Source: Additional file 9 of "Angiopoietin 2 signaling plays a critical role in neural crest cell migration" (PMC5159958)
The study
The authors film cranial neural crest cells and endothelial cells together in living quail embryos, and raise or lower angiopoietin 2 (Ang2), a secreted ligand known from blood vessel remodelling, in the neural crest to test what it does to both cell populations.

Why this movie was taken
It is the Ang2 gain-of-function case; no control is shown in the file. Premigratory neural crest of a transgenic Tie1:H2B-YFP quail embryo was electroporated with a full-length Ang2 overexpression vector. Magenta: cells carrying the vector (its fluorescent reporter is probably mKate2; the caption does not say). Green: endothelial cell nuclei. Single panel, confocal time-lapse at the rhombomere 4 (R4) level of the head, starting at about stage HH10. The neural tube is labelled at the left; labelled arrows on the first frame mark neural crest and endothelial cells. Stacks were taken every 8 min; the clock (h:min) runs from 00:00 to 10:08. The colour bar at lower right is a time scale. Scale bar 20 µm.

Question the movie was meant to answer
When neural crest cells overexpress Ang2, where and when do the neural crest and endothelial cells move, and what arrangements do the endothelial cells form over time?

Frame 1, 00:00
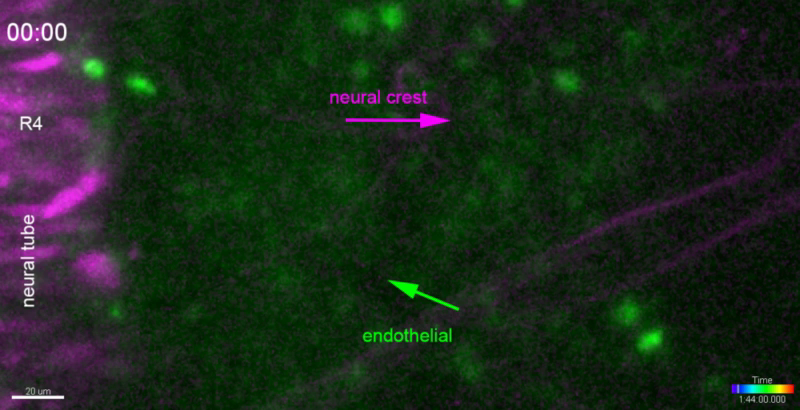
Two migratory populations are about to share the loose mesenchyme beside the hindbrain. Neural crest cells arise in the dorsal neural tube, undergo an epithelial-to-mesenchymal transition, and at R4 normally stream laterally toward the second branchial arch. Endothelial cells, largely from head mesoderm, move through the same tissue and assemble into vessels, including a plexus around the neural tube. Ang2 binds the endothelial receptor Tie2 and, depending on context, blocks or mimics Ang1, which can loosen vessels or promote remodelling. Here the crest becomes an excess Ang2 source, testing whether its signal alters endothelial routes and arrangement, or the crest's own migration. Tie1:H2B-YFP marks only nuclei, so vessels must be inferred from how nuclei line up.

At the start, the crest is still essentially premigratory: vector-carrying cells lie within the tube, many elongated across its wall like neuroepithelial cells, with no clear labelled stream outside. One rounded cell at the tube's edge may be preparing to leave or divide. Endothelial cells are sparse and not yet joined in a recognisable network; two already sit against or near the tube, while others are scattered laterally, so some reached it before labelled crest emerged. The faint lateral strands are probably not migrating crest; their identity is uncertain.

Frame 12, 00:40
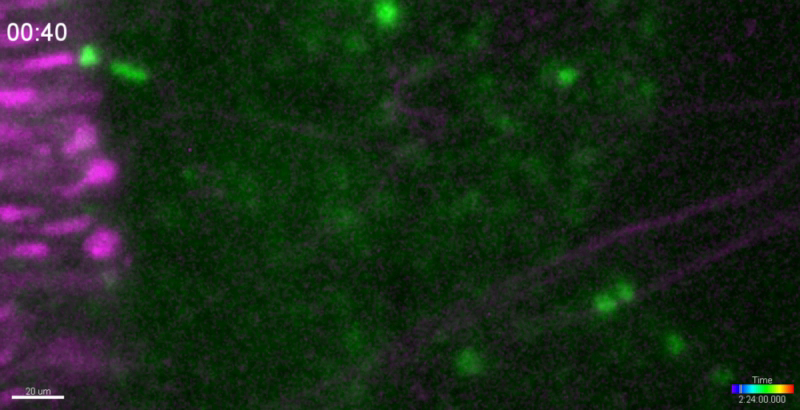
Labelled crest cells are probably beginning to delaminate, though none has clearly broken free. The slanted, spindle-shaped cell has shifted its bulk to the tube's outer edge, where it now has a rounded body and a thin tail pointing back into the wall. This fits a cell withdrawing its inner attachment as it loosens neighbour contacts, although a focus change could add to the effect. The rounded cell below it stays at the edge without visibly dividing. Neuroepithelial cells normally divide at the inner, apical surface, so exit is now the likelier reading.

Far laterally, one endothelial nucleus probably divides: it is replaced by two by 00:08. One apparent daughter then joins the neighbouring nucleus while the other stays apart, and the new pair ends up roughly 10 µm closer to the tube. The two endothelial cells already near the tube barely move. With no labelled crest outside, this motion needs no crest contact; secreted Ang2 could act earlier, but its effect cannot be judged here.

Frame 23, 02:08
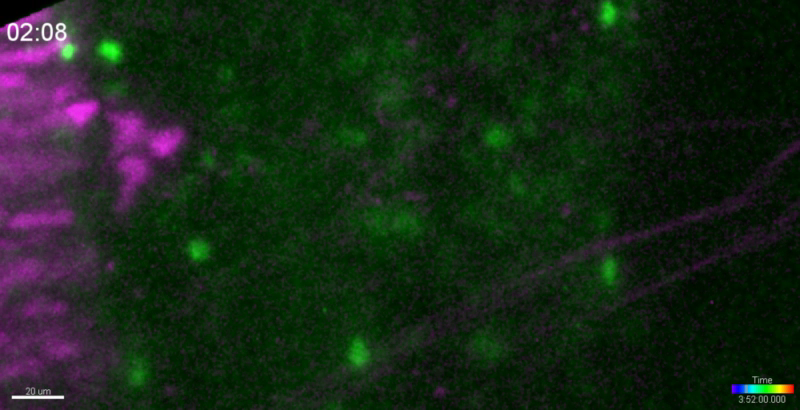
Crest delamination is now clear: three labelled cells have left the neural tube and begun migrating. The spindle-shaped and rounded cells reach its edge by 00:56, become irregular and stretched as they clear it by 01:12, and resolve into three bodies by 01:36. The rounded cell left without visibly dividing, supporting the exit reading. The foremost cell is about 25–30 µm out by 02:08, but the three stay close together, probably keeping transient contacts as crest cells in other streams do. A fourth cell reaches the edge behind them, so exit is continuing.

Endothelial cells remain motile individuals, with no aligned chain or network. The two beside the tube come together around 01:12–01:36, then part again, so no lasting junction is evident. Others appear nearer the tube, probably by migrating or entering the imaged depth. One lies roughly 40 µm from the leading crest cell, while an upper lateral nucleus moves away from the tube. This mixed movement gives no clear sign of uniform attraction to Ang2-expressing crest.

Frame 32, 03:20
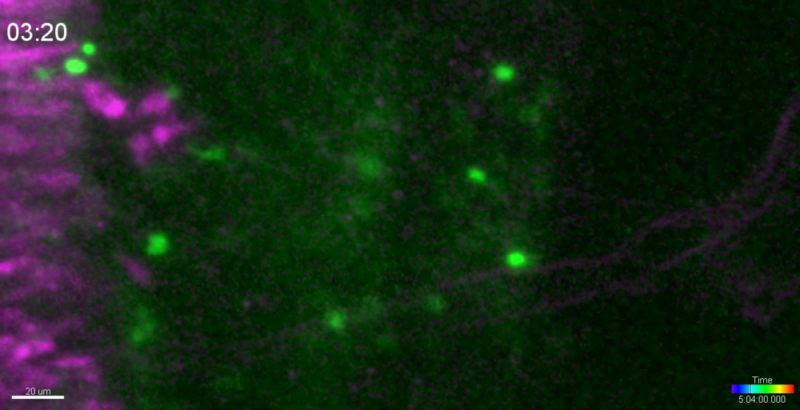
Crest exit continues from the same place, but the first three cells have nearly stopped advancing. Their foremost member is still about 30 µm from the tube, and the cells change shape without dispersing. The fourth cell clears the wall between 02:56 and 03:20, probably with a fifth, so later leavers are closing on a stalled front.

Crest and endothelial cells now come close for the first time. From 02:56 an elongated endothelial nucleus lies ahead of the leading crest cell, which by 03:20 points a thin protrusion almost to it; another, dimmer nucleus abuts the upper crest cell. Contact is plausible but unproven, because endothelial membranes are unlabelled. A faint labelled spindle also appears beside the tube, caudal to the main group, and may be a separate emigrant.

Lateral endothelial nuclei jump by up to about 35 µm toward the tube in the single step from 02:40 to 02:48, but the whole view turns and foreshortens in that step, so the embryo or view was repositioned and this is not migration. Afterwards they show no common inward movement, nor any chain, so Ang2 attraction remains unsupported.

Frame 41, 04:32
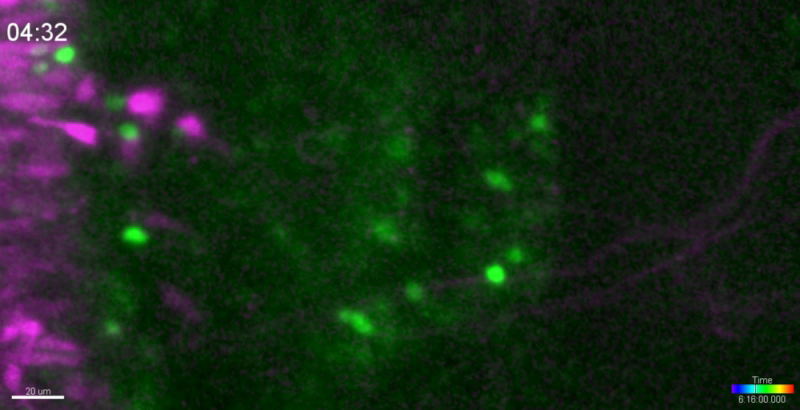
Two endothelial cells migrate inward past the outgoing crest, so contact or close approach stops neither population. The elongated nucleus that lay ahead of the leading crest cell travels roughly 30 µm toward the tube, half of it between 03:28 and 03:44. The dim nucleus beside the upper crest cell overlaps it, then emerges on its tube side. They may touch or pass at different depths. This inward, perhaps perineural, movement could reflect attraction to Ang2-expressing cells, but both go beyond the nearest crest.

The leading crest cell resumes advancing, gaining about 10 µm by 04:00, then stalls again with a thin protrusion. Another crest cell delaminates: by 04:16 it spans the wall as a spindle, and by 04:32 its body is at the edge with a tail behind. The faint separate spindle moves about 20 µm obliquely outward and caudally, supporting its identity as an emigrant. From about 04:08 a second faint spindle appears between it and the main group and heads outward, so crest now leaves along more than one path.

Laterally, one endothelial nucleus appears double from 03:36 to 04:08, then single again, so division is unproven. Several nuclei lie loosely along a strand, too widely spaced to establish a vessel.

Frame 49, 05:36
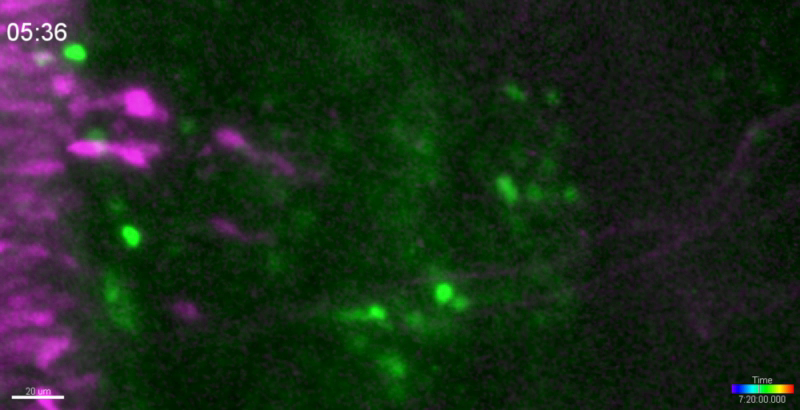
The crest stream lengthens by uneven advance rather than moving as one front. The leading cell extends a long outward process by 04:56, then its body follows, ending about 15 µm farther out. Protrusion followed by translocation suggests renewed traction on the mesenchyme. Of the two separate emigrants, the second, nearer the main group, moves outward by roughly 25 µm, while the first, more caudal one nearly stops. The rounded upper crest cell also hardly moves. Behind it, the delaminating spindle loses its tail by 05:04; by 05:36 two labelled bodies lie in tandem just outside the wall, probably because a follower has joined it.

Laterally, endothelial cells make their first convincing chain-like arrangement. Four nuclei line up along a strand, most clearly at 04:56; between 04:32 and 05:36 the outer pair moves about 20 µm inward while the inner ones change little, so the row shortens from about 60 to 35 µm. This may be early vessel assembly, but it forms far from labelled crest, so a link to Ang2 is unproven. The two endothelial cells between crest and tube meet and overlap, without clear fusion into a vessel.

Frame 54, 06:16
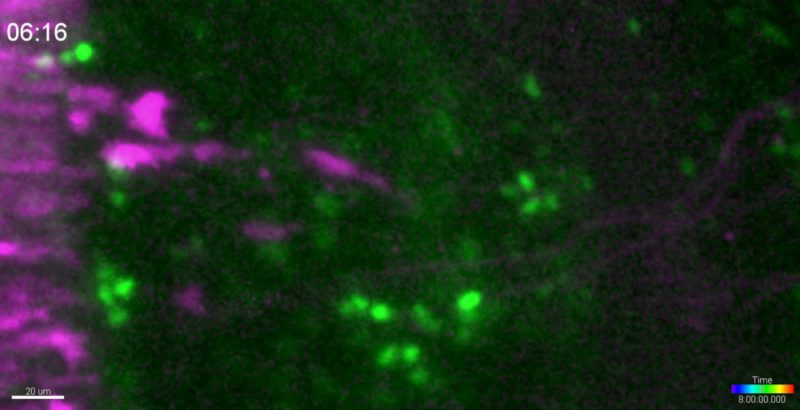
The crest stream now stretches quickly at its front. The leading cell advances about 25–30 µm, with its largest step between 05:52 and 06:00, keeping a spindle shape with a tapered outward end. From the tandem pair a second cell slides out behind it, led by a thin process toward the leader; it may be following matrix or a cell-contact cue. The faster separate emigrant gains about 15 µm, the caudal one almost nothing, and the rounded upper cell changes shape but hardly advances, so cells in the same Ang2-expressing population migrate or pause independently.

Beside the tube, an endothelial cell travels roughly 20 µm along the wall and joins others in a compact perineural cluster by 06:08, though sharper focus may also reveal more of its nuclei. Another endothelial nucleus still overlaps the crest pair; contact remains unproven.

Laterally, endothelial cells gather in small clumps rather than a continuous line. In the earlier row, the bright outer cell moves back outward about 10 µm, weakening the idea of steady convergence or attraction toward crest.

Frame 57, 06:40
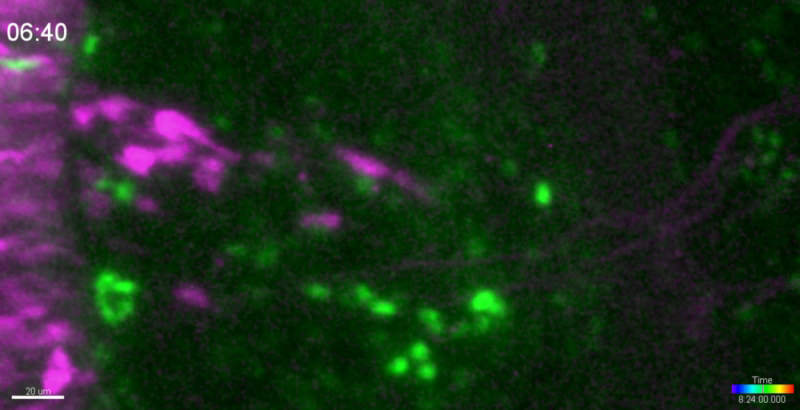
Endothelial cells beside the neural tube now make their first vessel-like arrangement: the compact perineural cluster opens into a ring, roughly 15–20 µm across, with nuclei around a dark centre by 06:32. This may be a small vessel in cross-section or a plexus loop. A lumen is unproven without a membrane or flow marker, and a focus change could help reveal it. Higher along the tube, an elongated endothelial nucleus slides about 10 µm inward over the tube, probably along its surface.

Laterally, the endothelial row begins to extend: its innermost nucleus separates from its neighbours and moves about 10 µm toward the tube, while the next pair shifts slightly outward. This is the clearest outward reach of a leading cell so far, still with gaps behind it.

The rounded upper crest cell finally polarises, stretching into a long outward process as its body advances about 10 µm, so its earlier pause was not permanent arrest. Two trailing crest cells line up behind it. The leader gains another 10–12 µm but slows, while the faster separate emigrant gains about 20 µm and the caudal one stays. The follower once heading toward the leader no longer clearly advances.

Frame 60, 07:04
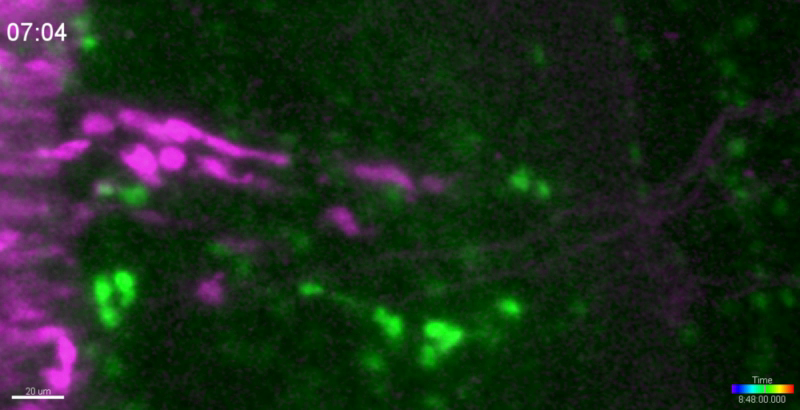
The lateral endothelial cells tighten their row into a linked chain. From 06:48 the bright outer cell moves roughly 15 µm inward and by 07:04 packs against the central nuclei, while its dimmer neighbour stays outside. A faint thread, about 25–30 µm long, now runs from the innermost nucleus to the next group. Because H2B-YFP is nuclear, the thread may be leaked reporter in a stretched cell process or a drawn-out nucleus; either suggests cells pulling on one another during early vessel assembly. A separate, compact endothelial nucleus farther out becomes two dimmer ones, probably by division, although a faint neighbour complicates the count.

Beside the tube, the ring holds its place but resolves into about three nuclei with an open outline, so a lumen remains unproven.

The upper crest cell's outward process lengthens about 20 µm, while its body advances much less. Another crest cell rounds up beside it, and a new spindle spans the tube wall, so delamination continues. The leader gains only about 7–10 µm.

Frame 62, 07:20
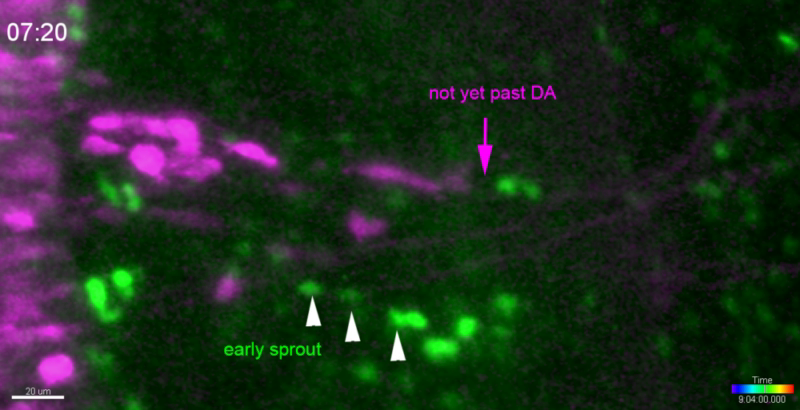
The authors mark the lateral endothelial chain as an early sprout, and the leading crest as not yet past the dorsal aorta (DA). In the study's unmanipulated r4 movie, crest cells already lie lateral to the endothelial cluster before it sprouts, so “early” probably means ahead of the crest's passage. The order here fits that reading, but the movies start at different stages, so a link to Ang2 remains unproven. In sprouting generally, a leading cell stays joined to followers; here the innermost nucleus holds its place while the thread behind it fades to a faint spot, perhaps an intermediate nucleus. The next group flattens along the chain, but the cluster beyond it spreads apart, so the sprout pauses.

The leading crest cell gains only 5–7 µm, while an endothelial pair ahead shifts about 5 µm inward and narrows the gap. The long process of the upper crest cell gives way to a compact spindle separated from its companions, probably a body translocating outward. The wall-spanning spindle leaves the tube.

The perineural ring opens further into a hook, weakening the lumen reading. Above it, two endothelial nuclei merge, then lie as parallel bars. This resembles division, but two were present beforehand, so rearrangement is equally plausible.

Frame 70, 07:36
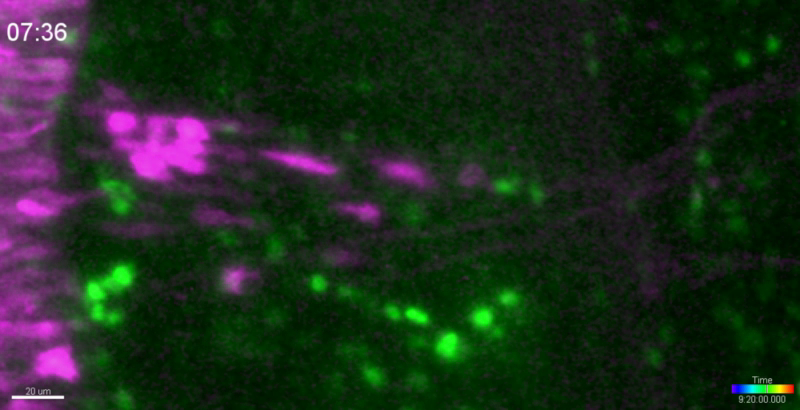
The upper crest cell now shows its migration cycle cleanly: its tip shoots about 20 µm outward by 07:28, then the rear catches up by 07:36, carrying the body roughly 18 µm. This supports the earlier reading that the compact spindle was translocating. The bright leader instead shortens with little net advance, so its follower closes the gap. A faint rounded crest cell or cell front ahead of it comes almost against the endothelial pair, without passing it. Behind them, the clustered crest cells round up and pack together, while another cell in the tube wall sends a thin process outward.

The endothelial sprout gains order rather than reach. Its innermost nucleus drifts about 3 µm outward, the next group resolves into two nuclei, and the outer cluster spreads into a beaded V continuous with the chain. The faint spot persists, so it is probably an intermediate nucleus.

Beside the tube, the hook resolves into about four nuclei, while the parallel bars blur together instead of separating, weakening division there.

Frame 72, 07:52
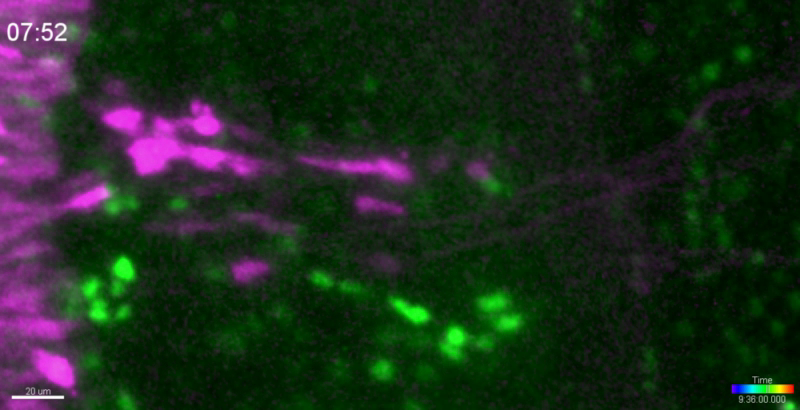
The crest stream is re-linking at its front while its crowded rear begins to unpack. The upper crest cell slides up behind the leader, which hardly advances, and by 07:52 they form an almost continuous strand, consistent with transient contact. Behind them, a cell at the cluster's outer edge stretches about 15–20 µm outward. Another delaminates quickly: its front forks at the tube wall at 07:44, then its body clears the wall as a spindle with a trailing tail, covering about 20 µm in all and ending against two perineural endothelial nuclei.

Farther out, one endothelial nucleus moves about 5 µm inward and abuts the faint crest cell, while its partner fades. They may touch, or overlap in depth.

The endothelial sprout again does not lengthen inward. Its two middle nuclei align into a rod, while the outer V folds into an arc. Beside the tube, the hook spreads into about five nuclei in a rough ring, so the plexus-loop reading regains support, though a lumen remains unproven.

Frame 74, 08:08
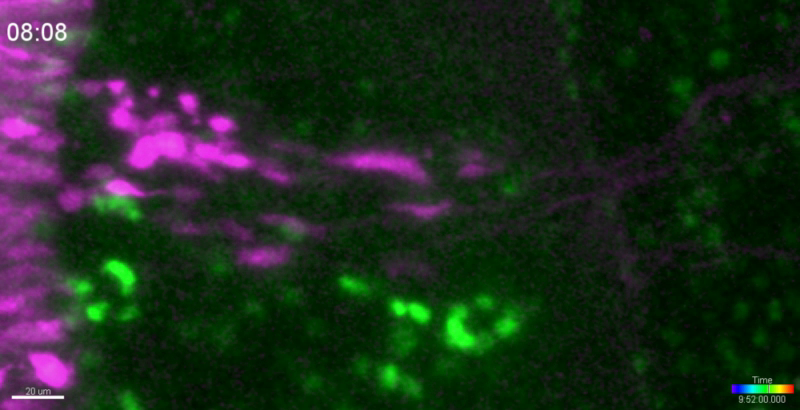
The lateral endothelial cells now reorganise around a central space instead of extending as a sprout. The outer arc closes into a nearly complete ring, about 25–30 µm across, with a long nucleus curved along its inner-facing side. This suggests cells wrapping around a forming loop or lumen, although membranes are unseen. The innermost nucleus stretches by 08:00, then lies about 12 µm farther outward, so the chain is compacting toward the ring. Perineural nuclei also bend around their gap.

The newest crest emigrant loses its tail and extends a thin outward process by 08:08, completing its switch to migratory polarity. An endothelial cell travels about 16 µm toward it and the tube, joining others beneath it; attraction is possible, Ang2's role untested.

The faster separate emigrant gains nearly 20 µm, the leading strand only about 7. Ahead, the endothelial nucleus draws away from the faint crest cell, so any contact was brief. In the rear cluster, a rounded, lobed cell gives way to two bodies, through division or fragmentation; from 08:00 smaller round fragments appear nearby, making blebbing or death plausible.

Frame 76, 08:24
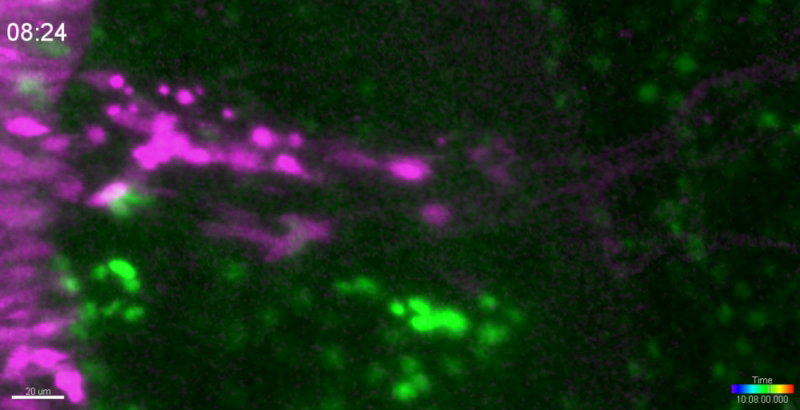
The lateral endothelial loop proves transient. The bright arc rounds up into a compact body by 08:16, shifting about 5 µm inward, then lengthens into two lobes packed against the middle pair by 08:24, while the nuclei of the outer rim dim and scatter. This weakens my earlier lumen reading: the cells are exchanging neighbours and condensing into a clump. Rounding then lobing could also be a division, but crowded nuclei obscure the count. The innermost nucleus barely moves, so the sprout does not extend.

At the crest front, the leading strand's outward end holds while its bright body compacts there, separating from a dimmer cell behind; this looks like rear contraction without new protrusion. The faster separate emigrant also rounds up, gaining only about 5 µm.

In the rear cluster, round fragments a few micrometres across persist and become more discrete, strengthening the case for blebbing or death, though one larger round body moves about 15 µm outward and may be a living cell. The newest emigrant loses its clear process as its signal overlaps the neighbouring endothelial nucleus; contact is plausible but unproven.

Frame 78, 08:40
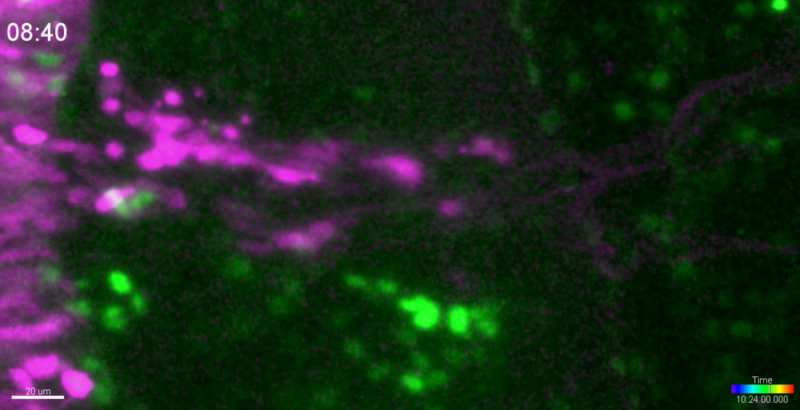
The lateral endothelial clump probably gains a cell and re-links as a chain. Its two-lobed body separates by 08:32 into compact nuclei about 13 µm apart; after the earlier rounding, this sequence strengthens the division reading, though crowding still prevents proof. One apparent daughter then packs against the middle nuclei. The innermost nucleus stretches obliquely and by 08:40 forms a beaded line reaching the clump, but its inward tip hardly moves: the sprout is reconnecting, not extending. The perineural arc also shortens as its bright nucleus rounds up, so that loop looks equally changeable.

The crest leader stretches by 08:32, then shortens again with no net gain, while the small rounded emigrant below advances about 6 µm. The newest emigrant re-extends a process roughly 20 µm past the neighbouring endothelial nuclei, its body remaining beside the tube, so the endothelial cells do not block protrusion. Round fragments persist around the rear cluster without moving together, still consistent with debris or blebs.

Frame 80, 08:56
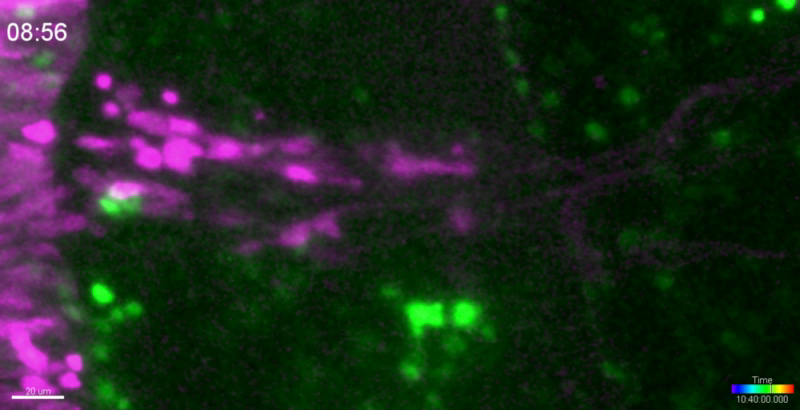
The lateral endothelial sprout withdraws its inward end instead of extending. Its beaded line shortens and fades through 08:48, and by 08:56 only a faint nucleus remains ahead of the clump, about 15 µm farther out. The link at 08:40 was therefore brief; retraction and slipping out of focus both fit. The clump squares up against its neighbour, while a short branch points toward deeper nuclei. Beside the tube, the bright nucleus moves about 8 µm toward the wall, and the former loop opens into a loose row along it, more like a remodelling plexus than a stable lumen.

Crest exit continues: a thin spindle pulls free of the tube, moving about 10 µm. The rear cluster loosens into discrete rounded cells. One small round body moves about 8 µm outward to join it, so not every fragment need be debris. Farther out, a follower extends a 20 µm process, and the leader stretches without gaining ground. An endothelial nucleus tucks under the newest emigrant; contact remains unproven.

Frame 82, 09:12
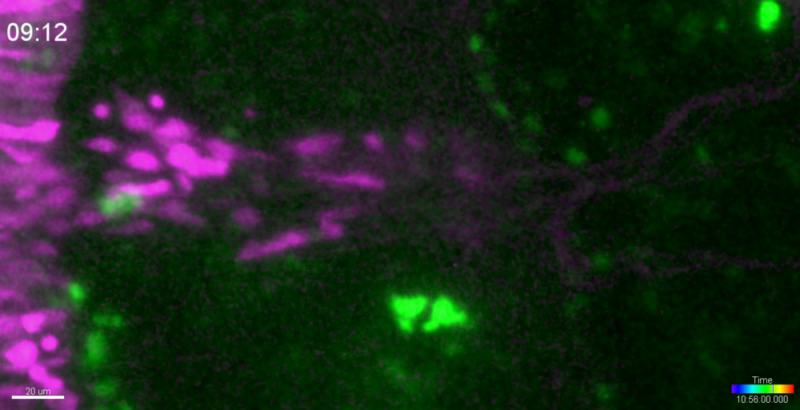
Much of the lateral endothelial displacement is now passive: the faint strands, scattered far nuclei and bright clump all move roughly 4–7 µm inward together. The strands have slid toward the tube at about 2 µm per 8 min since about 06:40, so this is a slow tissue movement, not a new response. In other quail vessels, endothelial cells also move both on their own and with the underlying tissue (PMC2939056). The clump's shift therefore gives no evidence for Ang2 attraction. Within it, nuclei repack into two broad, closely apposed groups, while the branch and deeper nuclei fade, so no sprout extends. The perineural nucleus moves about 10 µm to the tube wall, where it and its neighbours form a loose row, probably plexus remodelling.

One crest follower does migrate, against this drift: it stretches into a thin spindle by 09:04, then its body arrives about 20 µm farther out while its tip gains only about 8 µm, completing the process-first cycle. The previous leader and the faster separate emigrant dim into the background, perhaps by leaving the imaged depth. In the rear cluster, a large rounded cell extends a broad outward lobe, and the newest emigrant lengthens about 10 µm past endothelial nuclei that stay put.

